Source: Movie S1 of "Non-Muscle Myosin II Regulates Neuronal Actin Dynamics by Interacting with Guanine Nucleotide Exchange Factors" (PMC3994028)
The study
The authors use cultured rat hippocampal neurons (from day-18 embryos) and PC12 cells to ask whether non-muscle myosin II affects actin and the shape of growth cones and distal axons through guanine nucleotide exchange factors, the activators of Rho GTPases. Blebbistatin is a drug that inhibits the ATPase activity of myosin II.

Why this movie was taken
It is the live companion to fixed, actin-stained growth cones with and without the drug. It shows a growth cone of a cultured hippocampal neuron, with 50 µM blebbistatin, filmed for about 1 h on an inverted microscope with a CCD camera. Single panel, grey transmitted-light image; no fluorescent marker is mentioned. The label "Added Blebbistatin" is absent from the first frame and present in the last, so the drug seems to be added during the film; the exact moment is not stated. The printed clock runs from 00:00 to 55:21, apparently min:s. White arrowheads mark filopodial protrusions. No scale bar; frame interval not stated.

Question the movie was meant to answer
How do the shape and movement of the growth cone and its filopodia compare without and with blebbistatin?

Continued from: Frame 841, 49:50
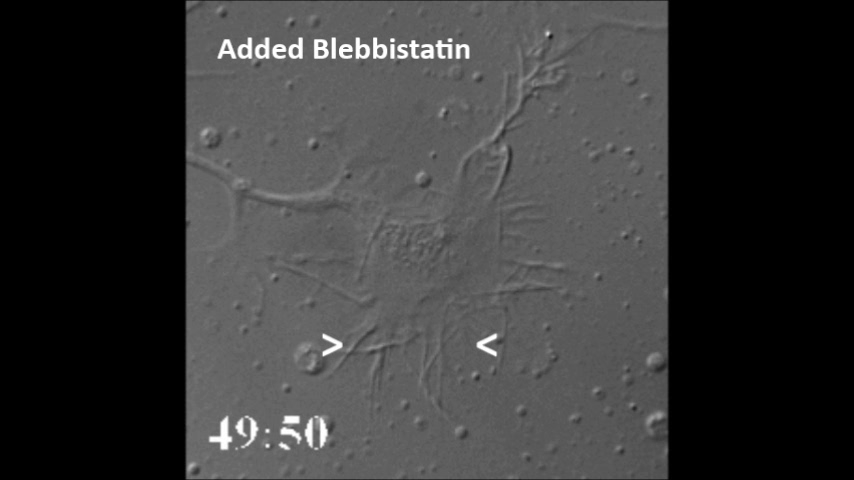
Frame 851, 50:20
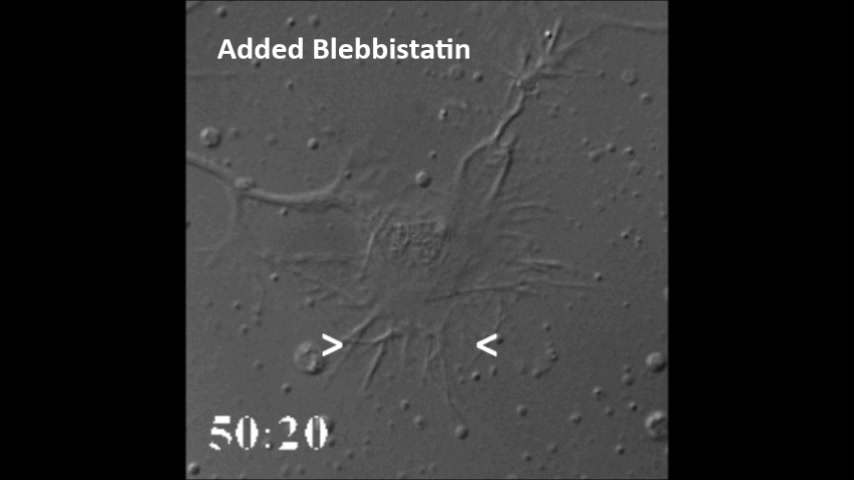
The growth cone splits and lengthens filopodia within the same half-minute, about 39 minutes into blebbistatin. Near the neurite, one long, straight bundle gives way to several thinner filopodia splayed along its former path. Loss of crosslinking probably lets its filaments separate, although replacement by new filopodia is possible. On the lower flank, paired filopodia are replaced by one thicker bundle, so gathering continues too. Distally, a straight filopodium now reaches beyond its earlier tip and can be followed deep into the cone. In Aplysia growth cones, blebbistatin likewise leaves long, unbuckled filopodia whose roots project deep into the central domain (PMC3281045), so this one is the more telling shape, though a single example.

The straight bundle bordering the distal edge is gone, while the one on the neurite-side margin persists. Tangential bundles are thus partly transient, weaker evidence of impaired radial organisation than I suggested.

The side arm keeps its two-sided base and stalk, while its tip exchanges looped processes for straighter filopodia radiating from a node, like a small growth cone. The thin strand to its neighbour remains. The shaft's swelling stays at the branch point, probably paused.

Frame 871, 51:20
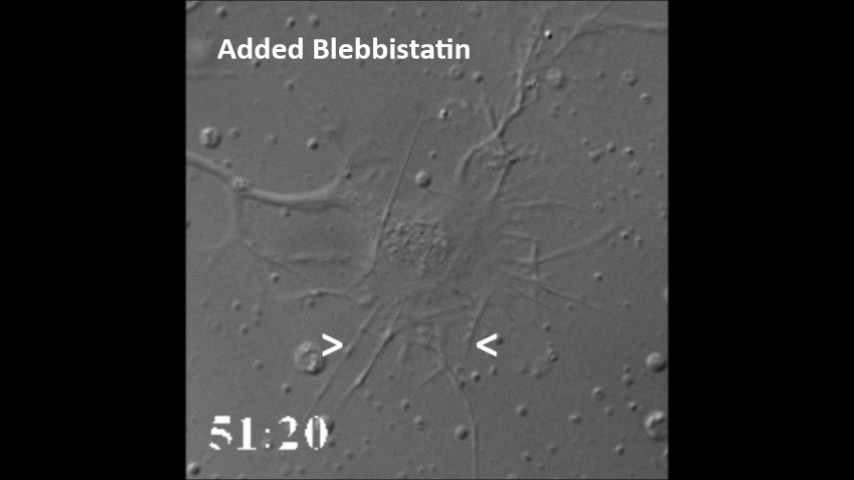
The growth cone extends long, straight filopodia on several sides within a minute, about 40 minutes into blebbistatin. On the lower flank, two bundles straighten into a near-parallel pair by 50:50, and one then reaches farther out. Beside them, a curved filopodium stretches past the field edge by 51:20. Continued tip assembly with weaker rearward pull would favour such lengths, but several long processes in one cone remain suggestive.

The bundle on the neurite-side margin now continues as a very long, straight filopodium into the open space between neurite and side arm. It was probably that filopodium's root, so it no longer supports impaired radial organisation. Appearing within half a minute, this filopodium may partly have swung or settled into focus.

Distally, the long filopodium is gone by 50:50, and another points elsewhere by 51:20. The side arm's link to its neighbour thickens by 50:50, then separates, so that contact was brief. Its two-sided base persists and sprouts short filopodia.

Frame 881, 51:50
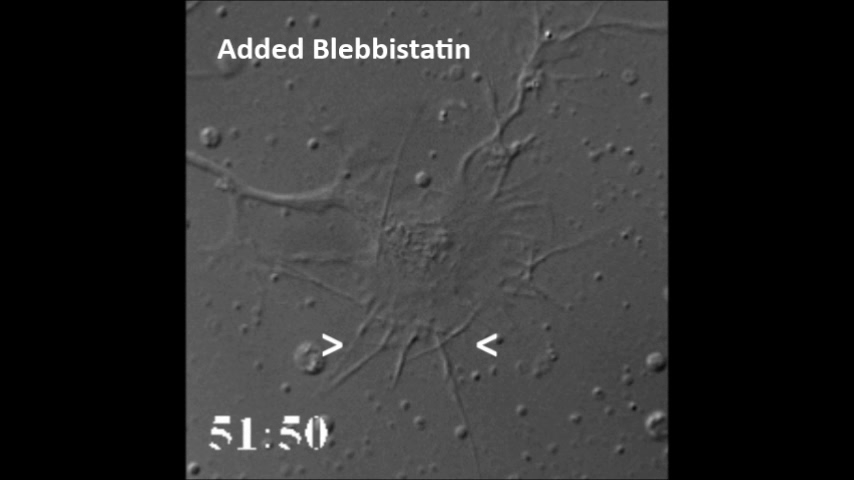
The growth cone withdraws and swings filopodia on its lower flank within half a minute, about 41 minutes into blebbistatin. Of the near-parallel pair, the one nearer the neurite shrinks to a stub, while the other shortens, kinks near its base and points closer to the large round particle. The curved filopodium beside them straightens and thins but still reaches far out, so long reach and rapid withdrawal coexist. Disassembly and residual flow probably suffice for retraction, though incomplete myosin II inhibition could help. Two short bundles now cross near the flank's margin.

Near the neurite, a kinked process is replaced by a straight one running to the lower strand, perhaps pivoted and pulled taut between attachments. The very long filopodium fades but holds position.

The side arm's tip touches its neighbour again, so contact is intermittent. The shaft's swelling has moved slightly away from the cone, to the shaft's edge, weakening my reading of cone-bound cargo; it may be reversing or external.

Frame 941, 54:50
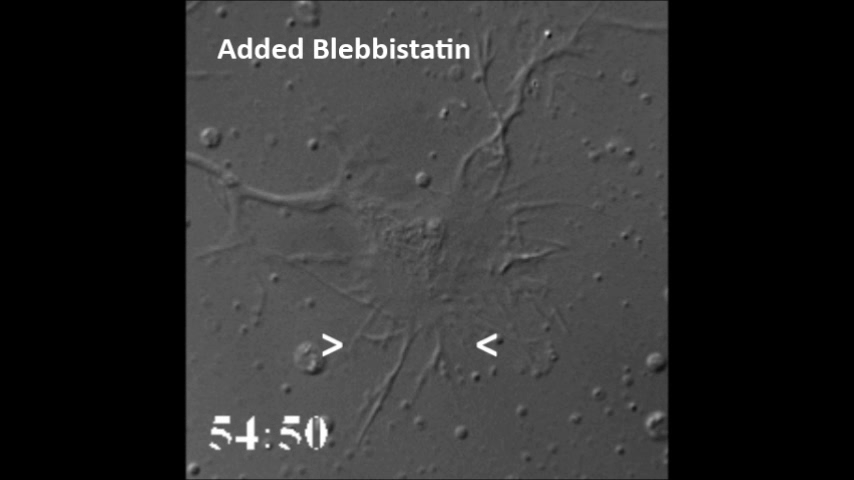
About 44 minutes into blebbistatin, the growth cone still grows filopodia far out and dismantles them within a minute, without net advance. On the lower flank, a bundle swings onto the large round particle by 52:20 and still touches it at 52:50, then shortens and is a faint stub by 53:50. Its neighbours branch and splay, and by 54:50 one long, tapering bundle stands there with a finer strand beside it, probably zippered together while its tip kept assembling. The filopodium that left the field had already shortened by 52:20.

Near the neurite, a straight process spans the lower strand and runs well past it by 52:50, then its outer part fades. The very long filopodium beside the side arm is lost by 53:50. Distally, long filopodia collapse after 53:50, leaving a short, thick, wedge-shaped bundle.

The side arm outlasts all this: its base closes into a compact loop, and a forked tip grows on its side process. Its far end looks continuous with the neighbouring process from 52:50 to 53:50, the longest contact so far, though whether they adhere cannot be seen. The swelling is back on the shaft at its branch point, making an external particle less likely.

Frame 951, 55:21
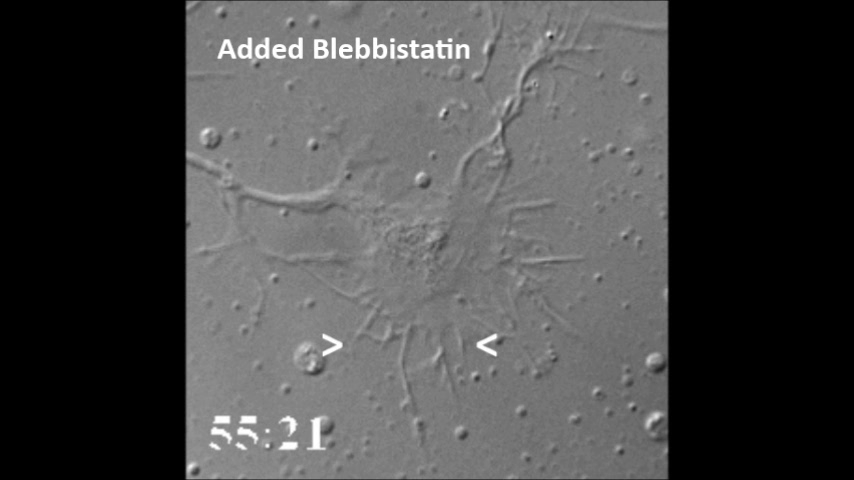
About 44 to 45 minutes into blebbistatin, the growth cone swings its lower-flank filopodia within half a minute. The long, tapering bundle gives way to a thinner, straight filopodium from nearly the same base, reaching about as far but pointing away from the shaft. Its neighbour shifts the same way and branches at a node. This shared shift favours pivoting at the bases, perhaps carried by flow in the actin network, although replacement is possible. Distally, the wedge-shaped bundle is replaced by a straight, rod-like filopodium reaching slightly farther.

The side arm keeps its looped base, and filopodia now fan from its far end, supporting an early branch with its own small growth cone. Brighter illumination may exaggerate their number.

The film ends with rapid turnover and no net advance. The arm is the clearest lasting change under drug, consistent with weakened contractility, but one cone without a parallel control cannot prove the cause.

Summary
A growth cone's shape reflects actin assembly at its edge balanced against rearward flow, disassembly and myosin II pull. Before the drug label, which switches on over the 10:06 image, the cone already cycles rapidly: its flank margin withdraws by 02:56, re-spreads as a ridged sheet by 05:00, and filopodia gather and separate between images a minute apart. Under blebbistatin this turnover continues. Flank filopodia often stand apart with little membrane between them (11:06-15:38, 35:11), though a sheet briefly returns around 19:18. Some reach far out (21:18, 44:18, 51:20) but are soon lost, so assembly and withdrawal both persist.

The lasting change is a side arm at the upper distal margin. A process stood there from the first image; after it is lost, a filopodial cluster forms by 33:10, thickens into a curved stalk by 36:11, meets a neighbouring process intermittently from 49:50 (longest at 52:50-53:50), and carries its own fan of filopodia by 55:21. Meanwhile the granular, probably organelle-rich centre and the upper neurite strand hold position, and the main cone makes no net advance.

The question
The movie answers this partly. Without drug (00:00-10:06), the cone is spread, with a thin periphery, ruffles and mostly short flank filopodia, although long filopodia already extend distally and others appear on the flank. With drug, its flank more often shows separate, branched or kinked filopodia (compare 00:00 with 15:38, 44:18 and 55:21), and it grows the side arm. Typical filopodial reach from the granular centre hardly changes; the longest filopodia reach only about 6% farther on the flank and 11% distally, mostly early in the drug distally, so lengthening is modest. In Aplysia, blebbistatin gives longer, unbuckled filopodia without loss of the veil between them (PMC3281045), so the withdrawn membrane here may not be a direct effect. Filopodial movement is not stopped. Speeds cannot be compared: images are a minute apart at first and mostly half a minute apart after 14:08, and the edge already differs as much after 30 s as after 60 s. The untreated period is short, one cone was filmed, and neither this film nor the companion film of a second neuron has a vehicle control, so the drug's role is suggested, not proven. Exchange factors and Rho GTPases cannot be assessed.

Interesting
1. The side arm emerges where a process stood before drug and repeatedly re-formed (straight at 10:06, bent at 15:38, branched at 35:11), and heads toward a neighbouring process. This could be a predisposed branch site, stabilised by microtubules or by contact. I am confident that the arm lasts, but unsure of its cause. Imaging labelled tubulin and actin, with vehicle controls and isolated cones, would test this.

2. Filopodia still retract, gather and swing sideways under drug, as at 54:50-55:21. Blebbistatin lowers rearward flow by at most about half in Aplysia, the rest being driven largely by edge assembly (PMC3281045), so assembly-driven flow, disassembly and crosslinkers may suffice; inhibition could also be incomplete. Persistence is clear, mechanism uncertain. Actin speckle imaging, dose series, fascin depletion and myosin II knockdown could separate these.

3. The granular centre stays confined despite the drug, and looks if anything more compact around 49:50-51:50, although myosin II is thought to restrict microtubules centrally (PMC7563147). Another constraint may act, perhaps microtubule organisation or remaining flow. I am moderately sure of the confinement, since focus varies. Organelle tracking with microtubule labelling and graded drug doses would test it.

